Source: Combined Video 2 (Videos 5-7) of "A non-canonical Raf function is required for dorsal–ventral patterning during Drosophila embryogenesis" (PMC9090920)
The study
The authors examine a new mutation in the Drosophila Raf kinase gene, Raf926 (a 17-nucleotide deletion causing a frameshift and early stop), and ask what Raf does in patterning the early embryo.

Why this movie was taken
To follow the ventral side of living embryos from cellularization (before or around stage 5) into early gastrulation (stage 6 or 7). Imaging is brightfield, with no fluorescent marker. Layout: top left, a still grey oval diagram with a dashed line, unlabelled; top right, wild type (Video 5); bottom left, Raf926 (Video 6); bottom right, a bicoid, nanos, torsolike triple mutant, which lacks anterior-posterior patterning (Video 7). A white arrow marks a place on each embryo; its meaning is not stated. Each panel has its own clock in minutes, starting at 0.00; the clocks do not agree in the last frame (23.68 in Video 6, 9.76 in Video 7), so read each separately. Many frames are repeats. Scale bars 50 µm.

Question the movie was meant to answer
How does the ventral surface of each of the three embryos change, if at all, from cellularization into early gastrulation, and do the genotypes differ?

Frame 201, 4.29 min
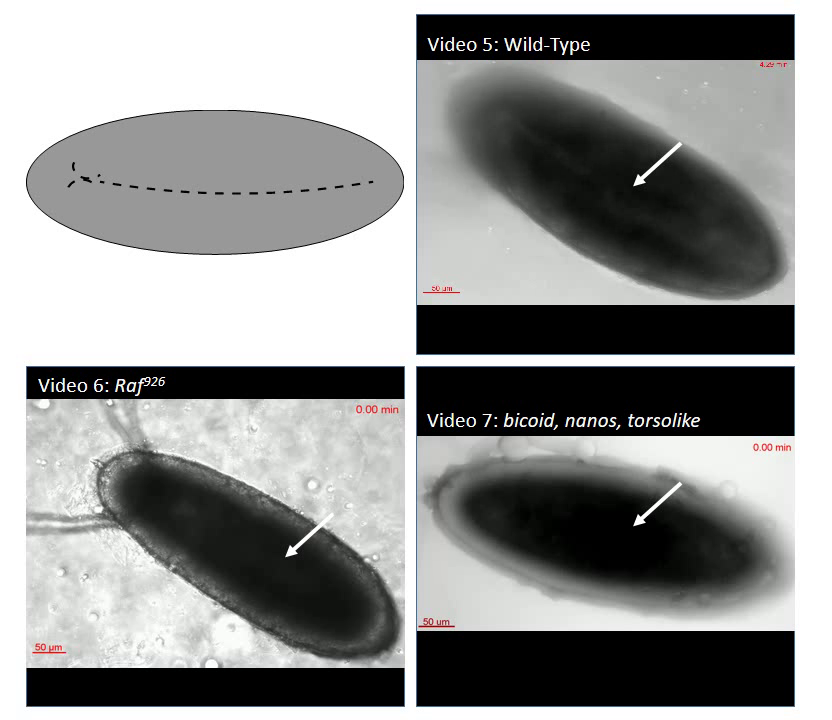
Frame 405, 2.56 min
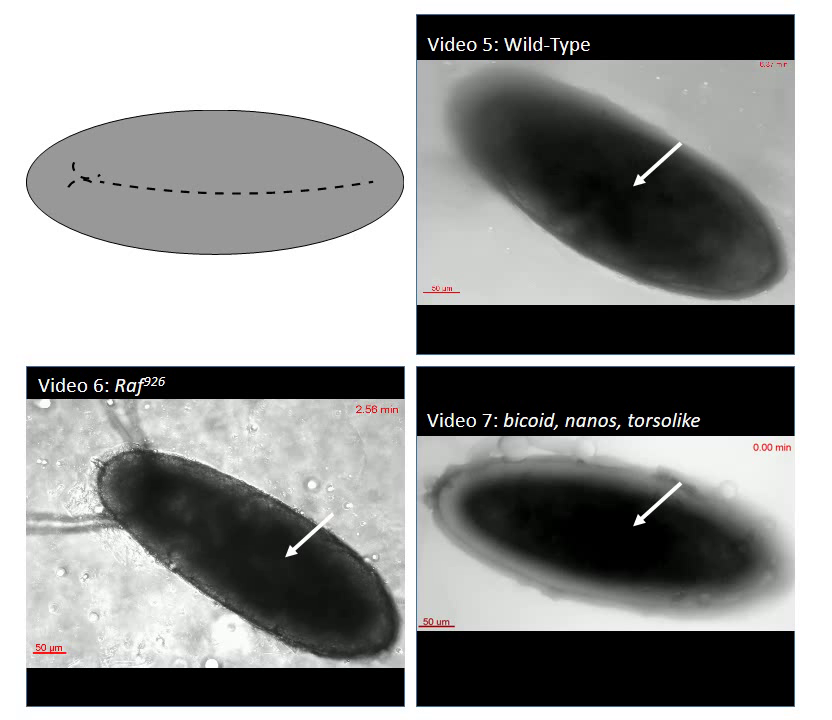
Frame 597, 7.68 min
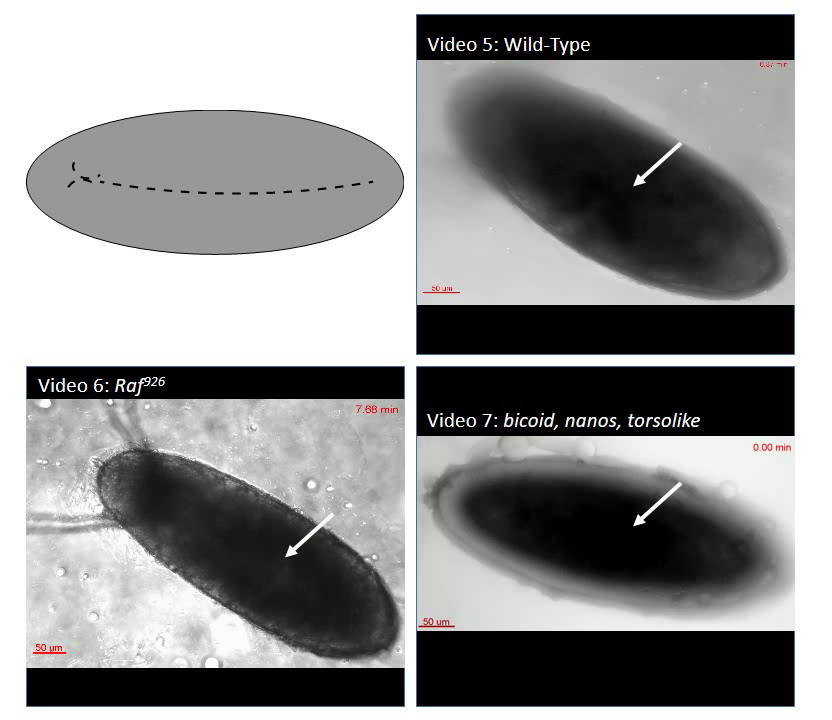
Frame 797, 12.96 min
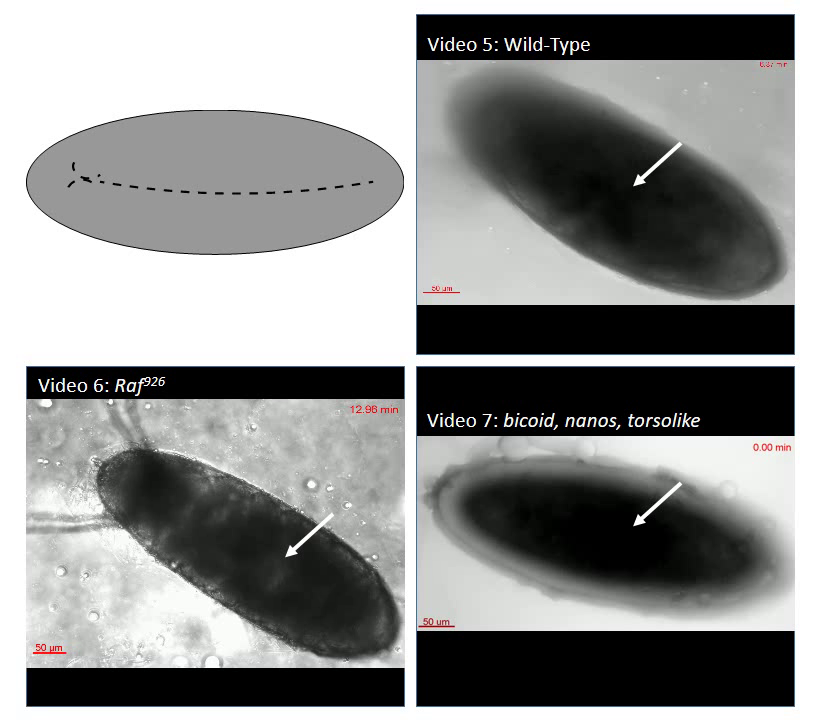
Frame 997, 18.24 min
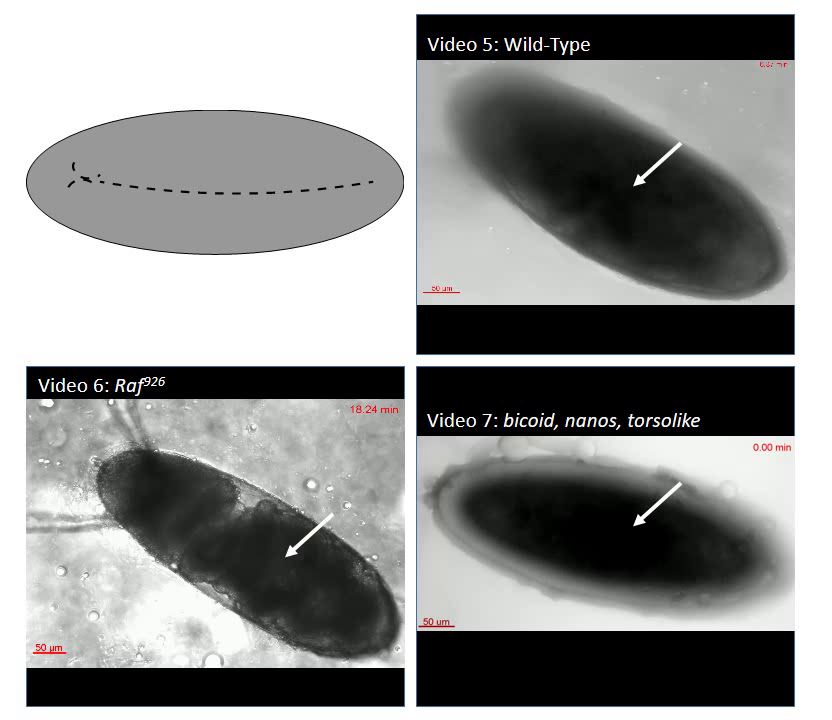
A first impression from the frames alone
Raf926 forms no visible lengthwise ventral furrow, although the embryo lacking terminal, anterior and posterior cues does. Seen: wild type and the triple mutant each show a lengthwise band that narrows to a line and disappears, while Raf926 shows none from 0.00 to 23.68 min. Known: torsolike loss prevents Torso activation at the poles, so missing terminal signal alone should not abolish the furrow. Inference: Raf may act outside the Torso pathway in dorsoventral patterning or in contraction. This is one embryo per genotype, with opaque yolk and uncertain roll, since two dorsal appendages alone do not tell a dorsal from a ventral view.

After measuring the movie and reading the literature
Raf926 embryo folds crosswise, never along midline
In this movie the one filmed Raf926 fly embryo shows no lengthwise belly furrow, while the one normal embryo and the one head-tail-patterning triple mutant both do, and it pinches crosswise instead; the movie was made to show this, and the paper reports it.

In a normal fly embryo gastrulation begins with the infolding of a strip of ventral cells. In brightfield this is a pale lengthwise band that narrows to a line and vanishes. The one wild-type embryo does this between about frames 136 and 229, and the one bicoid nanos torsolike (bnt) embryo between about 1459 and 1552. The one Raf926 embryo does not. Deep clefts cut across its body and a wide yolk-poor gap opens behind the anterior part.

I straightened each embryo and looked for a pale ridge present at once in three stretches of the axis, away from the drawn arrow. The score peaked at 0.84 in wild type, 1.41 in bnt and 0.017 in Raf926. A full-strength synthetic furrow added to Raf926 frames was always found at the midline, a half-strength one in about 70% of frames, but one lying well to one side was often missed. So a normal, centred furrow is absent; a faint or strongly rolled one is not excluded by this movie alone. A second measure, gradient anisotropy, did not separate the genotypes.

Only two other Raf926 embryos were filmed from before gastrulation. Both, judged by eye, lack a lengthwise furrow and fold or constrict crosswise; their roll is uncertain.

The best explanation is dorsalization: with no ventral fate there is nothing to fold. That rests on the paper's markers, which I did not retest: no nuclear Dorsal, even in optical section, low twist and snail, raised dorsal genes and denticle-free cuticle. Terminal signalling alone is contradicted by bnt, which another study also reports to keep dorsoventral fates and internalize mesoderm.

Whether loss of Raf itself is the cause is untested here. The germline clone makes the mutant X chromosome homozygous, and mapping followed lethality. An X-linked dorsal-group lesion such as gastrulation defective would look alike. Forced Raf activity drives Dorsal into nuclei, but that is sufficiency. The CRISPR cuticles, offered as support, look unlike the Raf926 tube. The authors name non-lethal second-site mutations as a possibility.

The finding is real but not new. The abstract, Results, video legend and Supplementary Figure 2 state it, with the bnt comparison and its purpose; crosswise folding is in Figure 1. The first reader's observation is confirmed. A role outside Torso is the authors' own conclusion; a contraction defect is disfavoured because ventral fates are already missing.

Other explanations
1. Second-site dorsal-group lesion on the same X, for example gastrulation defective (gd). For: gd is listed as fs(1) and its strong allele gives dorsalized embryos without twist or snail; the FRT19A clone makes the X homozygous; DC107 was used to rescue lethality, not shown to rescue dorsalization; amorphic maternal Raf alleles had not been linked to ventral fate. Against: CRISPR cuticles (but see) and RafGOF. About 50% (inference), untested.
2. Raf926-specific effect of the truncated product. For: authors' caveat. Against: overexpression harmless, no mRNA detected. About 10%.
3. Filmed from the dorsal side or rolled, hiding a furrow. For: roll cannot be read from the pixels and my detector weakens off-centre. Against: crosswise clefts, similar folds by SEM, no nuclear Dorsal in section. About 5% as sole cause.
4. Contrast or focus. For: sharper outline and different exposure. Against: injected full-strength bands are found at the midline. About 3%.
5. Loss of terminal signal alone. Contradicted by bnt here (1 of 1) and in PMC4846315.
Rivals 1 and 2 compete with Raf loss (40%) over the cause of dorsalization; 3 and 4 concern whether a furrow is truly absent.

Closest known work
PMC9090920 (source, opened): same embryos, same claim, plus Dorsal, Twist and RNA data. Nothing is left as new.
PMC4846315 (opened, passages): bnt embryos keep D/V fates and internalize mesoderm; same as the bnt panel, no Raf.
PMC11466282 (opened, passages): gd9 embryos dorsalized, no twist or snail; same class of phenotype, different gene.
PMC13390627 (opened, passages): Ras in germ-cell formation apart from Raf/MEK/ERK; no ventral furrow passage found.
PMC3781037 (abstract only): Pelle acts as Cactus kinase, which differs from the Raf-Cactus idea.

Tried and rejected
Simple midline ridge score: contaminated by the arrow shaft, replaced by the three-segment score. Gradient anisotropy: dominated by shading and does not separate the genotypes, so not used as evidence. First injection test: irregular bump and high threshold, replaced by a smooth band. Counting all four other movies as repeats: withdrawn, since only two start before gastrulation. Searches found no other paper reporting furrow loss in Raf mutants, within openly licensed titles and abstracts.

